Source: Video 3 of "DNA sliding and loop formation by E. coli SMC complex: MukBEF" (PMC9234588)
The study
The author uses single-molecule TIRF microscopy with purified proteins, not cells, to test what MukB, its partners MukE and MukF, and ATP do to DNA. Either the DNA or MukB is fixed to a coated glass surface.

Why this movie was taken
It belongs to the step-by-step test of the components, here MukB alone. A 48.5 kbp phage lambda DNA is attached to the surface by both ends and left slack in between. According to the text, it is incubated with 10 nM MukB in 50 mM NaCl, without MukE, MukF or ATP and without flow. The grey signal is presumably DNA stained with Sytox Orange; TIRF lights up only DNA near the surface, so brightness also depends on height. Single panel; printed clock 0.0 to 49.9 s, about 0.33 s per frame; scale bar 2 µm. Unsure: the file is matched to this condition by its number only, and the text describes the incubation over a longer time than this clock.

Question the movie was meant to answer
Does MukB alone change the shape, extent or movement of the tethered DNA over time, and if so, how and where along it?

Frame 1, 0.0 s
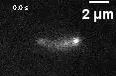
The system is one phage lambda DNA molecule, held to the glass by both ends, with purified MukB around it. MukB is the SMC subunit of MukBEF: a homodimer whose long coiled-coil arms join a hinge to two ATPase heads. In the full complex, MukF links the heads, MukE binds MukF, and ATP binding and hydrolysis drive the working cycle that organises the *E. coli* chromosome. Here MukE, MukF and ATP are reportedly absent, so any compaction would have to come from MukB binding, for example by bridging DNA segments. Other work makes the outcome uncertain: in gel assays MukB alone condensed nicked circular DNA, but condensing linear DNA also needed topoisomerase IV (PMC8934648).

At the start the DNA is slack and mostly open. It spans roughly 4 to 4.5 µm, about a quarter of its approximately 16 µm contour length, so thermal motion can spread the spare DNA sideways. The broad, grainy, slightly bowed band between the ends fits a loose coil blurred by that motion during the exposure. One end holds a compact bright focus, while the other is dimmer. The focus could be DNA held close to the glass at its anchor, where TIRF excites it most, or a cluster already gathered by MukB. A single frame cannot separate these, and MukB itself is not seen.

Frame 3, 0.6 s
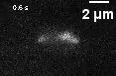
The slack DNA is still free to rearrange between its two anchors, and its middle swings from one side of the line joining them to the other within about 0.3 s. The ends stay put about 4 µm apart, so both tethers hold and the movement belongs to the spare DNA between them. With no flow or ATP reported, thermal motion is the simplest driver: a relaxed lambda-length coil is known to reshape itself in fractions of a second.

The compact focus at one anchor spreads out at 0.3 s. By 0.6 s the densest signal is a broader patch about 1 µm inward from that anchor. A tight, fixed MukB cluster should not loosen this fast, so that reading weakens. DNA held near the glass at its anchor remains possible, with loose coils nearby briefly crowding together or dipping toward the glass, where TIRF excites them more. A loosely bridged, mobile MukB–DNA cluster also remains possible, but would need to persist across later frames.

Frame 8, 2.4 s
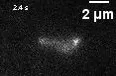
The slack DNA keeps wandering between fixed anchors, with no sign of lasting compaction by MukB. Its middle bows to one side until 1.0 s, lies near the line joining the anchors at 1.4 s, and sags to the other side by 2.4 s, while the ends stay about 4 µm apart. This fits thermal motion of a loose coil better than directed pulling, which should steadily take up the slack.

The dense patch inward of the anchor has dispersed by 1.0 s, and a mid-DNA focus at 1.4 s is gone by 1.7 s, so neither behaves like a stable bridged cluster. The middle almost vanishes at 2.1 s but returns by 2.4 s, probably because DNA rose out of the TIRF field and came back.

The bright focus recurs at its original anchor, which fits some DNA being held near the surface there; fluctuating nearby slack could explain its changes. MukB may still be bound, or bridging only briefly, without showing here.

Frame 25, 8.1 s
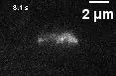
The slack DNA keeps redistributing between its fixed anchors, and MukB has still not visibly locked it into a compact state. DNA gathers into a dense patch about 1 µm wide beside the brighter anchor at 3.3 s and again at 4.4 s, but spreads and dims in between, and by 6.0 s it has opened into a broad arch on the opposite side from the earlier sag. Such reversible crowding fits thermal motion, with transient MukB bridges possible.

A new dense spot appears mid-DNA at 7.0 s and is looser at 7.3 s. By 7.7 s the densest DNA lies beside the brighter anchor instead, and at 8.1 s a looser patch is back about 1.6 µm from that anchor. The gap makes repeated chance crowding near the glass likelier than one cluster held by bridges. The DNA signal often favours this half, so slack may be unevenly held there, or simply lie closer to the surface.

With both ends fixed, compaction should show as slack being taken up and smaller sideways excursions, which remain large until at least 6.0 s.

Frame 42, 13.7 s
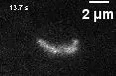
The DNA remains freely flexible, and MukB has not visibly taken up its slack by 13.7 s. The middle arches about 1 µm to one side at 10.0 s, arches as far again from 12.3 to 13.0 s, lies near the anchor line at 13.3 s, then hangs about 0.9 µm to the other side at 13.7 s, while both anchors hold. Steady residual flow would favour one side, so this reversal fits thermal motion of the whole slack coil.

No mid-DNA cluster holds. The middle is already dim between brighter ends at 8.4 s, DNA is densest about 1 µm inside one anchor at 8.6 s, and a small mid-DNA focus at 9.0 s has opened into an arch by 9.3 s. Crowding that moves and vanishes from frame to frame needs no MukB bridge, though very brief ones cannot be excluded. At 10.6 s only the ends stay bright, probably because the middle rose out of the TIRF field, and DNA signal is spread along the molecule again by 13.7 s. Both halves are then similarly bright, so the earlier bias toward one half varies from moment to moment.

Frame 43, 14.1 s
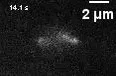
The slack DNA flips across the line joining its anchors within a single frame, so MukB has not pinned the middle to the glass or tied it into a rigid bundle. The sag of about 0.9 µm at 13.7 s is replaced by a weaker bow of roughly 0.5 µm on the opposite side at 14.1 s, while both ends hold. A shift of about 1.4 µm in 0.3 s is plausible for thermal motion of a loose, lambda-length coil.

The two halves now differ: one forms a fairly defined strand running to its anchor, while the other is a faint, wide haze. That DNA has probably moved during the exposure, risen away from the surface, or both, so its dimness does not mean DNA was lost. Brief or small-scale MukB bridging remains possible.

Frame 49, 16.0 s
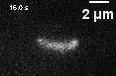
The slack DNA still moves as one flexible coil between fixed anchors, and MukB has not visibly locked any part of it. The half that was faint at 14.1 s holds a dense patch at 14.3 s, which spreads into an arch by 14.6 s. This supports reading that earlier dimness as motion or height, and the patch is too brief to be a stable bridged cluster.

The middle then stays bowed to the same side until about 15.3 s, when it nearly fades while DNA beside both anchors stays bright, so it probably rose out of the TIRF field. It returns near the anchor line at 15.6 s and sags about 0.5 µm to the other side by 16.0 s. A slow whole-molecule fluctuation could explain the second-long bow.

At 16.0 s the DNA forms a bright, continuous, fairly narrow band. Most likely more of it lies close to the glass; MukB bridging could also narrow it, but only persistence would support that.

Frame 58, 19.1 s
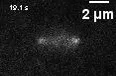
The DNA leaves and regains its narrow-band form within a few tenths of a second, so MukB has not visibly stabilised it. The band persists at 16.6 s, but at 17.0 s the middle is only a faint haze between the brighter anchored ends. A continuous band is back by 17.4 s, then gives way to haze again at 19.1 s. Most likely the slack rises from the glass and returns. A loosely bridged bundle could also rise intact, so dimming alone does not rule out bridging.

The band's shape argues against a locked kink. Its bend shifts about 0.7 µm along the molecule between 16.6 and 17.4 s, when it sags about 0.8 µm, and it is nearly straight by 18.7 s. The repeated sag to one side could be a thermal fluctuation of the coil or a weak bias in where the slack lies.

A separate round spot near one anchor at 18.7 s is gone by 19.1 s. With no visible link to the tethered DNA, it is probably a stray DNA molecule diffusing past.

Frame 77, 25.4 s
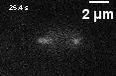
The tethered DNA still redistributes its slack, and crowding beside one anchor comes and goes rather than marking a lasting MukB cluster. A dense patch lies there at 20.0 s while the strand sags about 0.6 µm nearer the other end. By 20.6 s that patch has gone and DNA is spread along the middle, and at 21.4 s the opposite anchor is at least as bright.

From 21.7 to 25.1 s the first anchor is again the brighter end in every frame, yet the DNA beside it keeps changing form. It is a blunt patch at 21.7 s, sits at the foot of an arch of about 0.7 to 0.9 µm at 23.3 to 23.7 s, opens at 24.1 s into a sharp V hanging about 0.6 µm with both arms dense, and draws back to a compact patch at 24.4 s. The strand sags at 24.7 s and arches at 25.1 s. Slack lingering near the glass beside its tether explains this; weak, rapidly exchanging MukB bridges remain possible.

By 25.4 s only a dim focus remains there, DNA near the other anchor forms a longer stretch, and the middle is faint haze. The wide excursions show that MukB has not lastingly taken up the slack.

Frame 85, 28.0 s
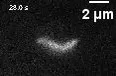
The crowding beside one anchor re-forms and comes apart within fractions of a second, so it looks like slack that often gathers there rather than DNA held by MukB. DNA makes a dense patch reaching about 1 µm inward from that anchor at 26.3 s, but at 26.6 s the two ends are equally bright, and at 27.0 s the molecule is a flat band bright along its length. The signal favours that anchor again at 27.6 s, and by 28.0 s it has opened into a band of nearly even brightness. Bridges holding that DNA would have to release within about 0.3 s; weak, rapidly exchanging MukB contacts remain possible.

The rest of the molecule stays flexible. It arches about 0.7 µm to one side at 25.6 s, and at 26.6 s its halves bow gently in opposite directions, as expected if segments fluctuate partly independently rather than as one stiff bundle. At 28.0 s it sags about 0.6 µm the other way, sharply outlined, probably because most of it lies near the glass, as in the earlier short-lived bands. MukB has still not visibly taken up the slack.

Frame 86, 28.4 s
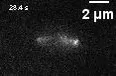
The slack DNA has left its sharply outlined sag within one frame, so MukB had not fixed that shape. The middle, which hung about 0.7 µm to one side at 28.0 s, is now a faint haze. One half forms a diffuse strand that slopes back to its anchor from slightly beyond the opposite side of the anchor line. The ends remain about 4 µm apart, so both tethers hold. Thermal motion most simply explains this: the spare DNA swung across, and much of it probably rose out of the TIRF field or blurred during the exposure.

A compact focus, about 0.5 µm wide, now sits at that half's anchor, where the DNA was no brighter than the rest of the band at 28.0 s. Nearby slack has probably crowded together or dipped toward the glass there. A MukB-bridged cluster could look the same, but one that appears this quickly would need to persist and move as a unit to be convincing.

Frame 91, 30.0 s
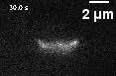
The slack DNA crosses the line joining its anchors, and the crowding at one anchor fails the test I set for a MukB-bridged cluster. That focus does persist, but not as a unit. It loosens into a patch about 1 µm wide by 28.7 s, tightens at 29.1 s, then changes shape until it has opened into a strand at 30.0 s, hardly brighter than its neighbours. Slack lingering near its tether explains this most simply, though weak, rapidly exchanging MukB contacts remain possible.

Meanwhile the middle goes from a faint, shallow arch at 29.1 s to a nearly straight band at 29.4 s. At 29.6 s the halves lean opposite ways around a dim middle, so they still move partly independently, and within the next frame the whole strand drops into a sag of about 0.5 µm at 30.0 s. Thermal motion suffices for a step of this size and speed, and the brighter middle at 30.0 s probably means DNA returned toward the glass. MukB has still not visibly taken up the slack.

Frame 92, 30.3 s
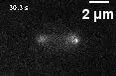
The slack DNA abandons its continuous sag within one frame, so MukB had not fixed that shape either. The middle, which hung about 0.6 µm to one side at 30.0 s, is now a faint haze reaching roughly 1 µm to both sides of the anchor line, while DNA beside each anchor stays brighter. As in the earlier fades, the middle probably rose out of the TIRF field, moved during the exposure, or both; bleaching is unlikely, since the signal has returned each time so far. The haze's width fits an open, fluctuating coil better than a tight bundle lifted intact, though a bundle swinging fast could also blur.

The strand at one anchor has re-formed a small bright focus within a looser patch, while DNA at the other makes a diffuse patch about 1 µm wide. Tethering limits how far these segments can rise, so both probably hold slack near the glass. MukB bridging is not needed to explain either, but brief contacts remain possible.

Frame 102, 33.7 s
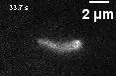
The slack DNA comes back into view as a continuous strand, supporting the reading that it had left the TIRF field or blurred rather than bleached. The middle is still haze at 31.0 and 31.3 s, with a slight arch at 31.0 s, but by 31.6 s a strand sags about 0.4 µm, and at 32.0 s it forms a sharp V sagging about 0.7 µm. It lies almost straight at 32.6 s, sags about 0.3 µm at 33.0 s, bows about 0.4 µm to the other side at 33.3 s, then sags about 0.7 µm at 33.7 s. Such frame-to-frame reversals fit thermal motion of a flexible coil rather than a kink locked by MukB, and any drift or surface attraction is too weak to hold the DNA on one side.

A dense patch, about 1 µm long, gathers beside the brighter anchor at 32.4 to 32.6 s, where the strand was thin at 32.0 s, and has loosened by 33.0 s, though that end is bright again at 33.7 s. Slack collecting there explains this; brief MukB bridges remain possible, but MukB has still not visibly taken up the slack.

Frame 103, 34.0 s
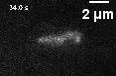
The slack DNA nearest the brighter anchor swings across the anchor line within one frame, so MukB had not fixed the latest sag or the crowding beside that anchor. That segment moves by about 1.2 µm, from the sagging side into an arch roughly 0.6 µm beyond the line. The other half settles close to the line as a broad, grainy band, with faint haze still on the side where it had sagged. Both ends hold, about 4 µm apart. The unequal response of the two halves fits a flexible coil whose segments fluctuate partly independently, rather than one stiff, bridged bundle.

The dense patch beside the brighter anchor shrinks to a dimmer focus at the tether, probably because its slack spread into the arch, rose from the glass, or both. Brief MukB contacts could release this quickly, but are not needed to explain it. The reversal again shows that nothing holds the DNA on one side.

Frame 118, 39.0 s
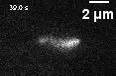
The slack DNA gathers and spreads again and again, and MukB has still not visibly locked any of it. The DNA sags back about 0.5 µm by 34.3 s. Dense DNA sits beside the brighter anchor at 34.7 s and fills a mid-DNA patch over 1 µm long about a second later, but the next frame, at 36.0 s, shows only haze there. A patch lies partway toward that anchor at 36.7 s, when the molecule arches about 0.6 to 0.9 µm; at 37.0 s the middle is faint again. DNA forms a compact patch at the anchor by 37.3 s, then opens into a nearly even band by 38.0 s.

A MukB-bridged cluster could drift along DNA, but here each patch disperses before the next appears, so separate thermal crowding events near the glass explain them more simply.

By 39.0 s the DNA sags about 0.3 µm the other way, and its signal is concentrated over about 1.7 µm beside the brighter anchor. The flat bands at 34.7 and 38.0 s might have suggested taken-up slack, but the arch between them shows the slack is still free. The recurring bias toward one anchor probably means slack there often lies close to the surface; brief MukB contacts could contribute.

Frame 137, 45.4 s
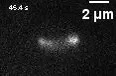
The slack DNA keeps trading density between its two ends and middle, so MukB has not visibly held a cluster in one place. The bright stretch seen beside one anchor at 39.0 s has broken up by 39.3 s; a tight focus sits at that anchor at 39.7 s, when the middle fades, and by 40.0 s the opposite anchor is at least as bright. The molecule is a nearly flat, diffuse band at 41.1 s, and density returns to the first anchor by 42.1 s. At 43.4 s a focus lies mid-DNA, at the bottom of a sag of about 0.5 µm, but the next frame, at 43.8 s, shows almost nothing between the ends, so it is far too short-lived to suggest stable bridging.

The visible strand makes no large arch here, which could hint at slack being taken up. However, the near-total fade at 43.8 s and a haze nearly 2 µm wide at 44.3 s are better explained by an open, fluctuating coil partly out of the TIRF field.

By 45.4 s a rounded patch about 1 µm wide has re-formed at the usual anchor. Slack repeatedly gathering near the glass explains it; brief MukB contacts remain possible.

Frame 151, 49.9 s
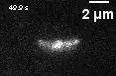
The slack DNA opens and then gathers again, and up to the last frame MukB has not visibly locked it into a compact state. The rounded patch beside the usual anchor stretches into a dense, sagging strand about 2 µm long at 45.8 s and has dispersed by 46.1 s, leaving dim foci at both ends. A hooked patch forms about 1 µm inside that anchor at 46.7 s and is gone by 47.0 s, when the middle is a very faint arch reaching nearly 1 µm to one side; this weakens the earlier hint that slack was being taken up. DNA collects beside the anchor again by 48.4 s, is mostly haze at 49.1 s, then spreads along the other half by 49.4 s.

At 49.9 s a bright cluster about 1 µm wide appears mid-DNA, within a narrow band sagging about 0.4 µm. It is absent in the frame before, so slack crowding near the glass is the simplest explanation. MukB bridging is possible, but the movie ends before persistence can be tested. The returning brightness, with total signal only about 5% lower over the movie, argues against major bleaching or DNA loss.

Over these 50 s, thermal motion suffices; without a MukB-free control, subtle or slower effects remain open.

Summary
One lambda DNA molecule, reportedly about 16 µm long, is held by two anchors about 4.1 µm apart, so its ample slack can reshape by thermal motion. Purified MukB, which can bind and may bridge DNA, is not itself visible, and MukE, MukF and ATP are reportedly absent. Both tethers hold throughout. The slack DNA arches about 1 µm at 12.3–13.0 s, sags about 0.9 µm at 13.7 s, then bows the other way at 14.1 s. The middle repeatedly fades and returns, for example from 30.3 to 31.6 s, probably because DNA leaves the TIRF field or blurs. DNA often crowds beside one anchor (20.0, 21.7–25.1, 32.4–32.6, 45.4 s), but the patch keeps changing shape and disperses. Mid-DNA patches (7.0, 35.8, 43.4 s) last one or two frames. A wide, faint arch at 47.0 s shows that slack remains. A mid-DNA cluster appears at 49.9 s, the last frame, so its fate is unknown. I saw no progressive compaction.

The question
The movie answers this partly. Over 50 s, MukB alone causes no visible lasting change in the DNA's shape, extent or mobility. The anchors prevent end-to-end shortening, so the useful evidence is sideways motion and memory. The middle lies on average 0.21 µm from the anchor line in the first 10 s, 0.34 µm from 10 to 20 s, and 0.17–0.20 µm afterwards. The late values are slightly lower, but the apparent decline owes much to the lively 10–20 s episode and is weak evidence that slack was taken up. The shape keeps little memory: the middle's position correlates only about 0.3 after one frame and 0.1 after two, and crowding beyond the average pattern is forgotten within about 0.7 s. For comparison, in video 6 of the same study (condition not confirmed here), slack DNAs straighten within about a minute and carry foci that stay in place for over 100 s, so lasting compaction is recognisable in this kind of assay. Nothing like it occurs here. This agrees with gel work in which MukB alone did not condense linear DNA (PMC8934648). Weak bridging, altered stiffness or slower compaction cannot be excluded: there is no MukB-free control, MukB is unseen, the match to this condition is uncertain, and the described incubation is longer.

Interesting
1. DNA is brighter beside the same anchor in about five of six frames (for example 0.0, 24.4, 32.6, 45.4 s), by about 40% on average. Slack may linger near the glass there, or MukB may bind weakly near that end. I am sure of the bias but not its cause; the runs of consecutive frames are no longer than chance would give with such a bias. Labelled MukB, many molecules with identified ends, and MukB-free controls would test this.

2. The DNA visits both sides of the anchor line equally, yet it is brighter and sharper when it sags to one side (13.7, 17.4, 28.0, 33.7 s) than when it arches to the other (13.0, 23.3, 47.0 s); the middle is about 1.7 times brighter. Slack probably lies nearer the glass on that side, through surface attraction, a slight tilt or uneven illumination. I am fairly sure of the difference and unsure of its cause. Comparing neighbouring molecules, with and without MukB, would separate shared from local effects.

3. The two halves usually move together (correlation about 0.7), as expected for the slowest motion of one slack chain, but sometimes lean opposite ways (3.3, 26.6, 46.7 s), suggesting that no stiff bundle spans the molecule. I am moderately sure, because height and blur distort shape. Correlating motion along the DNA across MukB concentrations, with faster imaging and height measurement, could reveal subtle bridging or stiffening, which should lengthen correlations or slow relaxation.

